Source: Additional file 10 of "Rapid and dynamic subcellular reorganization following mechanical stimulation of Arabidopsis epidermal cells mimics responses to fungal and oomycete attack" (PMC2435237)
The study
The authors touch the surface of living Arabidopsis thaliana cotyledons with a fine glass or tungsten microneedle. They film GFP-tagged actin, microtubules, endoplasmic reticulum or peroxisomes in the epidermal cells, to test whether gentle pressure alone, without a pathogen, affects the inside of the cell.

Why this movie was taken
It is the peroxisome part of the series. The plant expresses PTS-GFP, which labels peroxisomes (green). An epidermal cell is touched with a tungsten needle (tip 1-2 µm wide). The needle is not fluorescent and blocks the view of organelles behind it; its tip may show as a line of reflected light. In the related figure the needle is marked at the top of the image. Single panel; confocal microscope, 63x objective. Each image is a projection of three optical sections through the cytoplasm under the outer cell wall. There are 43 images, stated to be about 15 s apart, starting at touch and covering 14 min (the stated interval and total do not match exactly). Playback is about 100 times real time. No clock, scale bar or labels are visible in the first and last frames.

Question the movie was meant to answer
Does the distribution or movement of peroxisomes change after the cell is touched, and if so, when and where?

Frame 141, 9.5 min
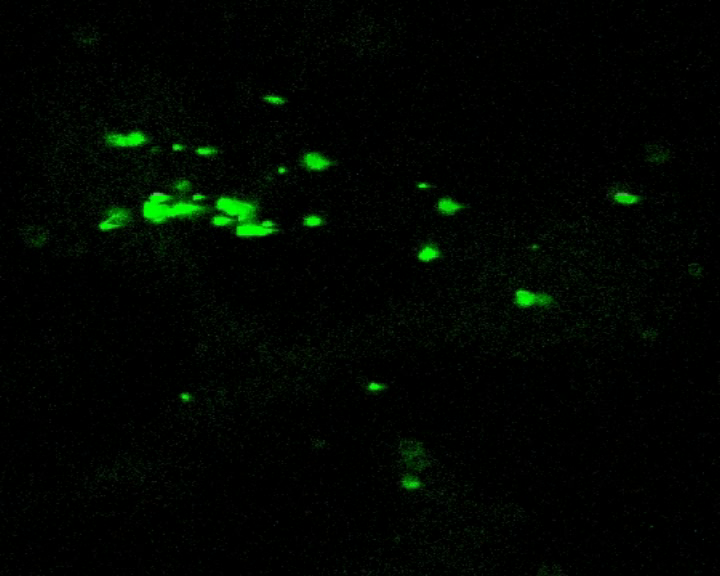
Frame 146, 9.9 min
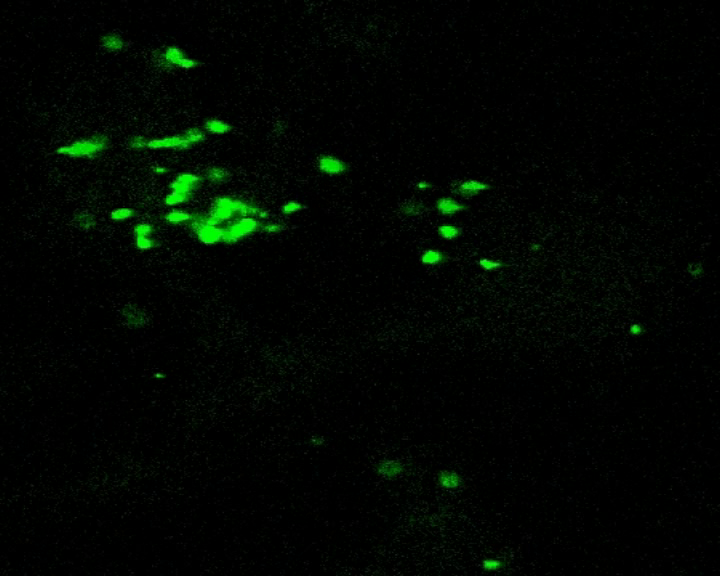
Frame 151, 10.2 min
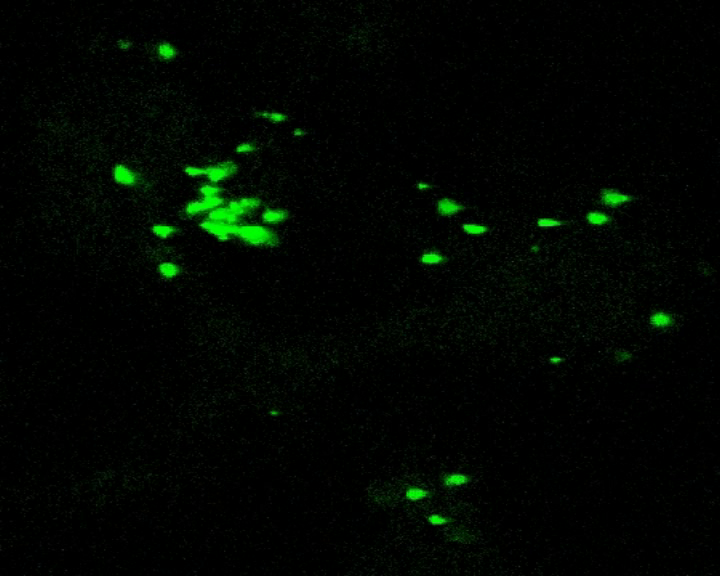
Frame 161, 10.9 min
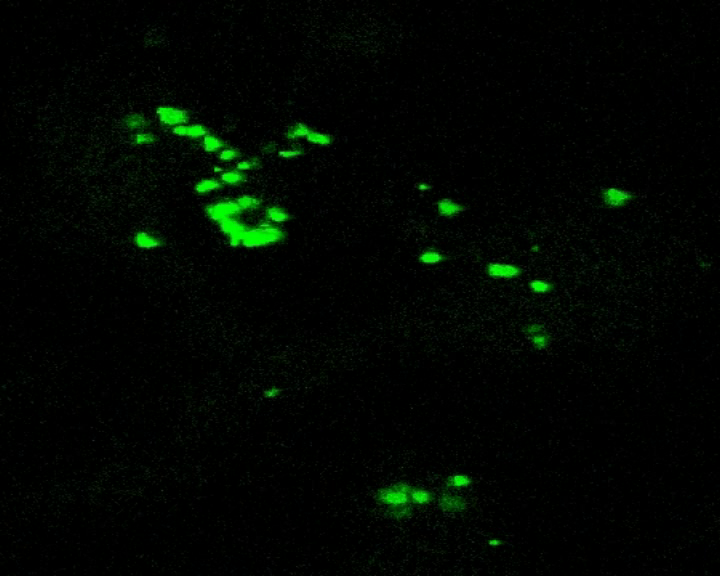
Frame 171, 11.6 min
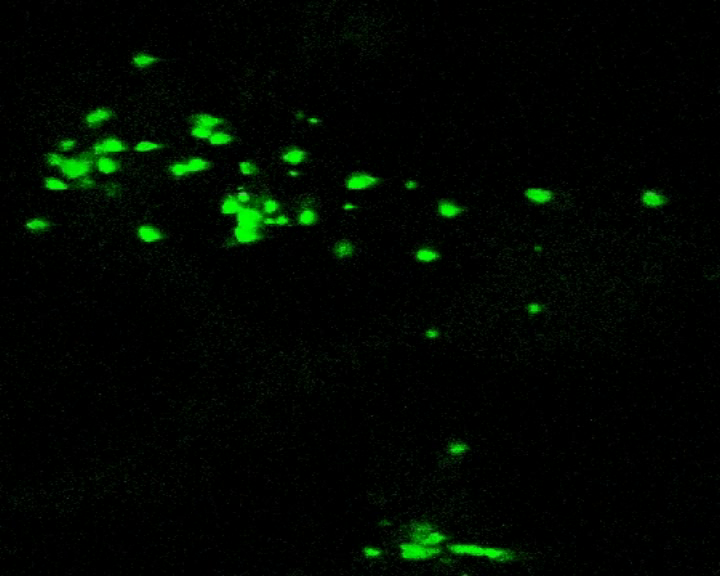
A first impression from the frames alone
A zone just below the accumulation is almost emptied as the core forms, so the gathering is one-sided. Before about 8.5 min peroxisomes crossed and paused in this zone (a pair at 4.3 to 5.8 min, a group at 7.1 to 7.5 min, one parked lower down from about 2.4 to 8.8 min). The lower parked one is gone at 9.2 min, as the aggregates form. From 9.5 to 12.2 min only a few small or dim spots appear there, while the core keeps a fairly sharp lower edge and grows upward and leftward. The faint diffuse haze in the zone also weakens. The cell may have drawn cytoplasm from this side into the contact area, lost the actin tracks crossing it, or let the vacuole bulge there. Local loss of focus is the main alternative.

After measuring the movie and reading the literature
Space below the touch site briefly loses peroxisomes
In one touched leaf cell, while peroxisomes clustered at the needle tip, the area just below the cluster held no other peroxisomes in eight images in a row, about two and a half minutes, and was then entered again.

No cause could be tested: there is one peroxisome movie, one cell, three thin sections and no marker for the vacuole, cytosol or actin in it. What can be tested is whether the gap exists, on which side, and how it fits with the haze.

The gap exists. A box about 14-33 µm below the tip held peroxisomes in 27 of 27 earlier images, none in 8 of 8 (about 9.2-11.9 min), and some in 7 of 7 afterwards. It is one-sided: of 24 directions round the tip, only those from right-down to down are empty for seven or eight images, though they had been well used before. Left and up stayed occupied. Limits: a box 30 px longer contains spots in 5 of the 8 images, and nine-image gaps occur elsewhere in the field, one before the cluster formed.

Recruitment to the cluster explains part of it. Of two objects in the box at image 22, one, a group, appears to reach the tip by image 26, as Fig. 7 panels X-AA also show. The other, the long-parked one the first reader noticed, does not join. It drifts away, and its departure is the last step of the clearing. The paper already says that the local area became depleted of peroxisomes outside the cluster, without naming a side or reporting the re-entry.

The haze changes on a different schedule. Next to the tip it falls by more than half by about 2-4 min, before clustering, and the pit spreads. Peroxisomes then sit sharply focused within the pit. Over the whole movie, haze and peroxisome count in the zone do fall together (rho 0.40); in the later images they do not. The data therefore neither establish nor rule out a shared cause. General defocus is unlikely, since spots to either side stay sharp during the gap, but a local depth change below the tip is open.

In other cells, ER and actin remain visible below the tip, although ER dims late in most directions and microtubule signal below the tip falls to 0.38 beside a dark gap between lobes. None of these shows peroxisomes.

Verdict: a real, brief, lopsided gap in one cell, mainly a detail of depletion the authors reported. Withdrawn cytoplasm, lost tracks and a bulging vacuole remain untested. Full-depth stacks with a tonoplast or cytosol marker in several touched cells would decide.

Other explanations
1. Local focus or depth change (about 0.2). For: three thin sections; early haze pit; new haze at top and bottom edges; lower-field spots are dimmer than elsewhere (peak 173 and 212 against about 230-250). Against: spots to right and left were as sharp in images 28-35 as before (gradient 49.6 and 51.1), so no general defocus; spots in the pit were sharp at images 11-24. Organelles below the stack inside the zone cannot be seen, so this stays open.
2. Vacuole bulge or thin cytoplasm (about 0.15). For: fading haze; haze and count correlate overall. Against: peroxisomes occupy the dark pit for minutes and return when haze is weakest. Untested, no marker.
3. Lost actin tracks (about 0.1). For: fits a temporary gap. Against: actin persists below the tip in 2 of 2 actin movies opened, but those are other cells. Untested here.
4. Needle shadow (under 0.05): needle enters from the top.
5. Bleaching: explains some late dimming, not the early local pit.
6. Held frames: excluded by using distinct images.

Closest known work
PMC2435237 (source, opened): nearest. Same cell, same cluster and same local depletion. Left as new: the side, the 8-image duration, the re-entry and the early haze loss, all in one cell. Its microtubule-depleted zone surrounds the tip and is another structure.
PMC8137707 (opened for a word search only; no match for peroxisome, mechanical, touch or needle): the abstract reports epidermal chloroplast movement triggered by fungal appressoria. Similar theme, different organelle and stimulus.
PMC12481158 (not opened, abstract): says organelle transport to penetration sites is well documented; no depletion zone.
Ten searches allowed; the eight run gave no one-sided peroxisome depletion under a needle.

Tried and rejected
My first account said the zone's peroxisomes mostly joined the core; tracking supports this for 1 of 2 objects only, so it was narrowed. I also said the haze does not support any link; the overall correlation (0.40, p 0.009) is against that, so it was softened. Threshold 15: detects haze grains, unusable as counts. Box scan: longest runs (up to 11 images) mostly in or beside this zone, but 9-image runs elsewhere. Sharpness test: cannot test organelles that are missing; lower-field spots in images 36-42 are softer (gradient 37.7). Other movies, straight-down sector, first to last block: ER 1.0, 1.02, 0.91, 1.32, 0.96, 0.71, with left and lower-left falling to 0.57 and 0.71; actin cloud 1.0 to 0.94; microtubules 1.0 to 0.38, where a dark gap adjoins the tip. Tip positions there were set by eye. The ER and microtubule values are weak signs in favour of uneven dimming, though ER right and lower-right also fall late (0.84, 0.91).

